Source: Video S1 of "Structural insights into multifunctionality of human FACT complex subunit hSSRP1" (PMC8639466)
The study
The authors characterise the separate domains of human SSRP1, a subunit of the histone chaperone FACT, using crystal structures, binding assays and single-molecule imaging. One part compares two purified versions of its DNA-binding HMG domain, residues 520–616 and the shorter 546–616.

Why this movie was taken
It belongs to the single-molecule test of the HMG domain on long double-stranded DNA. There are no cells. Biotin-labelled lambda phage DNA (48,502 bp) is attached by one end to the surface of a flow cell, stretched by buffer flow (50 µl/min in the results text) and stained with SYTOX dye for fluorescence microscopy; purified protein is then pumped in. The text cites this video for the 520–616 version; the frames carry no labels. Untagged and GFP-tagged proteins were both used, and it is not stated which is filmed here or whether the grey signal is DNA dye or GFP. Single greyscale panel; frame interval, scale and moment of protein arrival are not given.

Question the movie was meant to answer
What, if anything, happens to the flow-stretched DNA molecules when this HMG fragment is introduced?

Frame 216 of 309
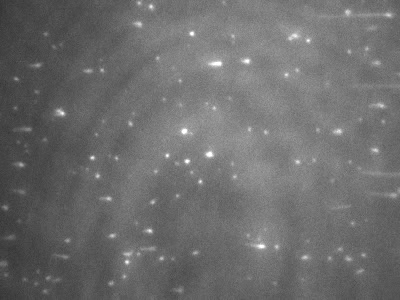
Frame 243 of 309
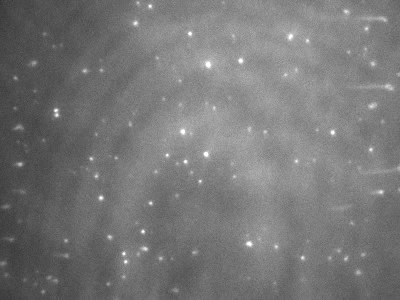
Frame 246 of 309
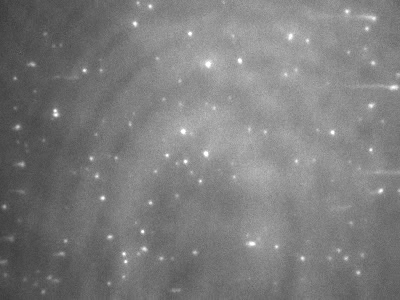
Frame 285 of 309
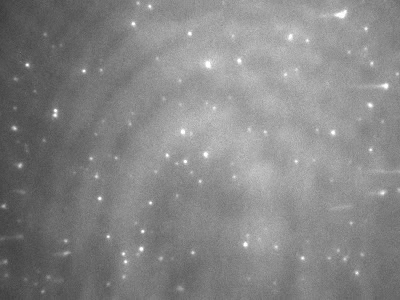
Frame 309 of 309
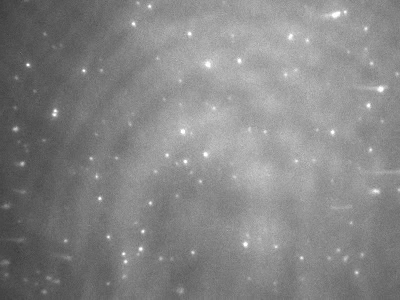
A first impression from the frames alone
Dense head on a thin straight stem: condensed and extended DNA coexist in one molecule. Frames show: the late tethers carry a compact bright head at the free end of a thin, straight stem, and the stem shortens while staying aligned with flow. Established: tension in a flow-stretched tether is highest at the anchor and near zero at the free end. Inference: condensation starts where tension is lowest and reels in the stem, so two states coexist along one chain with a moving boundary, as in a tension-gated, cooperative transition. Uniform bending alone would shorten the whole chain evenly.

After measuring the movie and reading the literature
DNA shortens with a bright loose end
When this DNA-bending protein fragment is pumped in, the last two stretched DNA molecules to shorten carry a bright, dense loose end on a thin stem, but in most molecules that could be measured simple softening of the whole chain would give much the same picture.

What is not established comes first. The first reader argued that a dense head on a thin stem rules out uniform bending. A simple worm-like-chain model in flow says otherwise: softening the whole chain equally makes the slack free end dense (head-to-stem 3.4-5.7) while the stem brightens only modestly. The tests that could separate the two ideas, several flow rates or a fixed force, cannot be run on these movies.

What is seen. DNA tied at its left end and stretched rightward shortens to small spots at the anchors. Both named late tethers (2 of 2) carry a compact bright head at the free end of a straight stem, and the head moves toward the anchor. In the second tether the head is 5-6.4 times brighter than the stem, compared with 1.7-3.1 for five tethers before shortening and 0.9-2.7 for five tethers in the inactive-fragment movie. The uppermost tether's head roughly doubled at near-constant total signal. About 65 of 309 frames are distinct, and drift and saturation are minor.

What speaks for and against two states. In the second tether the stem does not brighten (95 before, 71-88 later), which the softening model does not predict; a third edge tether is compatible. But the original lengths of both are unknown, because their ends began outside the field. In the other 5 of 7 tethers measured, including the uppermost, the stem brightens during shortening. In the cleanest mid-field pair the rise, 1.02-1.43 fold, is close to what softening alone predicts. Several mid-field molecules also lose signal, for unknown reasons, so conservation of mass is not general. The model is crude and overstates the starting tip brightness.

My reading is that a softened chain in a tension gradient explains most of the movie (about 55%), with true condensation a serious rival (about 35%). That low tension favours the free end is an inference under both.

What was known. The paper reports retraction and infers bending; Figure 3D already shows a bright end on a dimmer stem, unremarked, and 3E plots length only. The supplement's legends describe no such analysis, and its images could not be opened. HP1-alpha compaction from the free end, with an unchanged stem and the same tension argument, is published. Sox2's HMG domain forms foci on tethered DNA, and related HMG boxes soften DNA strongly.

The finding is real as a picture, its interpretation is only partly supported, and what remains new is small.

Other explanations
1. True two-state condensation, a dense protein-DNA phase reeling in an unchanged stem (about 35%). For: B's non-rising stem and compact head (1 of 7 clearly; y~172 is compatible); A's total roughly constant while its head grows; HP1-alpha does this, Sox2's HMGB domain makes foci. Against: stem rises in 5 of 7, including A late; the softening model yields similar heads.
2. Flow slowing or stopping (about 5%). For: would relax tethers from the free end. Against: B and y~172 keep straight stems no denser than before; finished molecules are tight spots. No independent flow record.
3. Ordinary bright tip of protein-free tethers (under 5% as a full account). Present before shortening and in S2, but at 0.9-3.1, not 5-6.
4. Neighbouring molecule in the head: A passes a collapsed spot at x~347; none seen in B's path.
5. Display artefact: background rises 85 to 134, few saturated pixels, B's stem steady under the same display.
6. Grey signal is GFP, not dye: cannot be settled; DNA visible before shortening favours dye (inference).

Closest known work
Nearest: PMC7932698 (opened), HP1-alpha on DNA curtains: compaction concentrates DNA at the free end, then incorporates upstream DNA sequentially into one condensate; no appreciable dye rise on uncompacted DNA; low tension at the free end given as the reason. Same: geometry and proposed reason. Differs: protein, dCas9 end label, far larger N; here most stems do brighten. Left as new: only that an SSRP1 HMG fragment gives a similar picture.
PMC9271091 (opened): Sox2 and its HMGB domain alone form foci on singly and doubly tethered lambda DNA; no flow-stretched free-end front in the passages read.
PMC5331113 (opened): HMG boxes, including Nhp6A, reduce persistence length to about 5 nm and bind cooperatively; no head-stem image in the passages read.
PMC6600607 (opened): Abf2p compacts flow-extended DNA; primary paper not opened.
PMC6271276 (opened): dendrimers coat and shorten flow-stretched DNA evenly.
PMC11317135 (opened): ParB, dual-trap passages. PMC13142342 (opened): no match to search words. PMC12377632 (abstract only).

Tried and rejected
My first reading (two-state growth at about 75%) was dropped after the softening model. Intensity conservation as a general test: fails in several mid-field molecules (60-80% loss) for unknown reasons (dye loss, bleaching, quenching). B before frame 230 cannot test conservation or head/stem ratio. Automatic end-finding is unreliable after collapse or overlap (C, G; late E and H ratios); not used. Model limits: no coil drag, no wall shear, no dye lengthening, no fluctuations. Not testable here: flow-rate dependence, force threshold, protein-free control at identical flow, dye versus GFP. The frame interval is not given, so no rates.

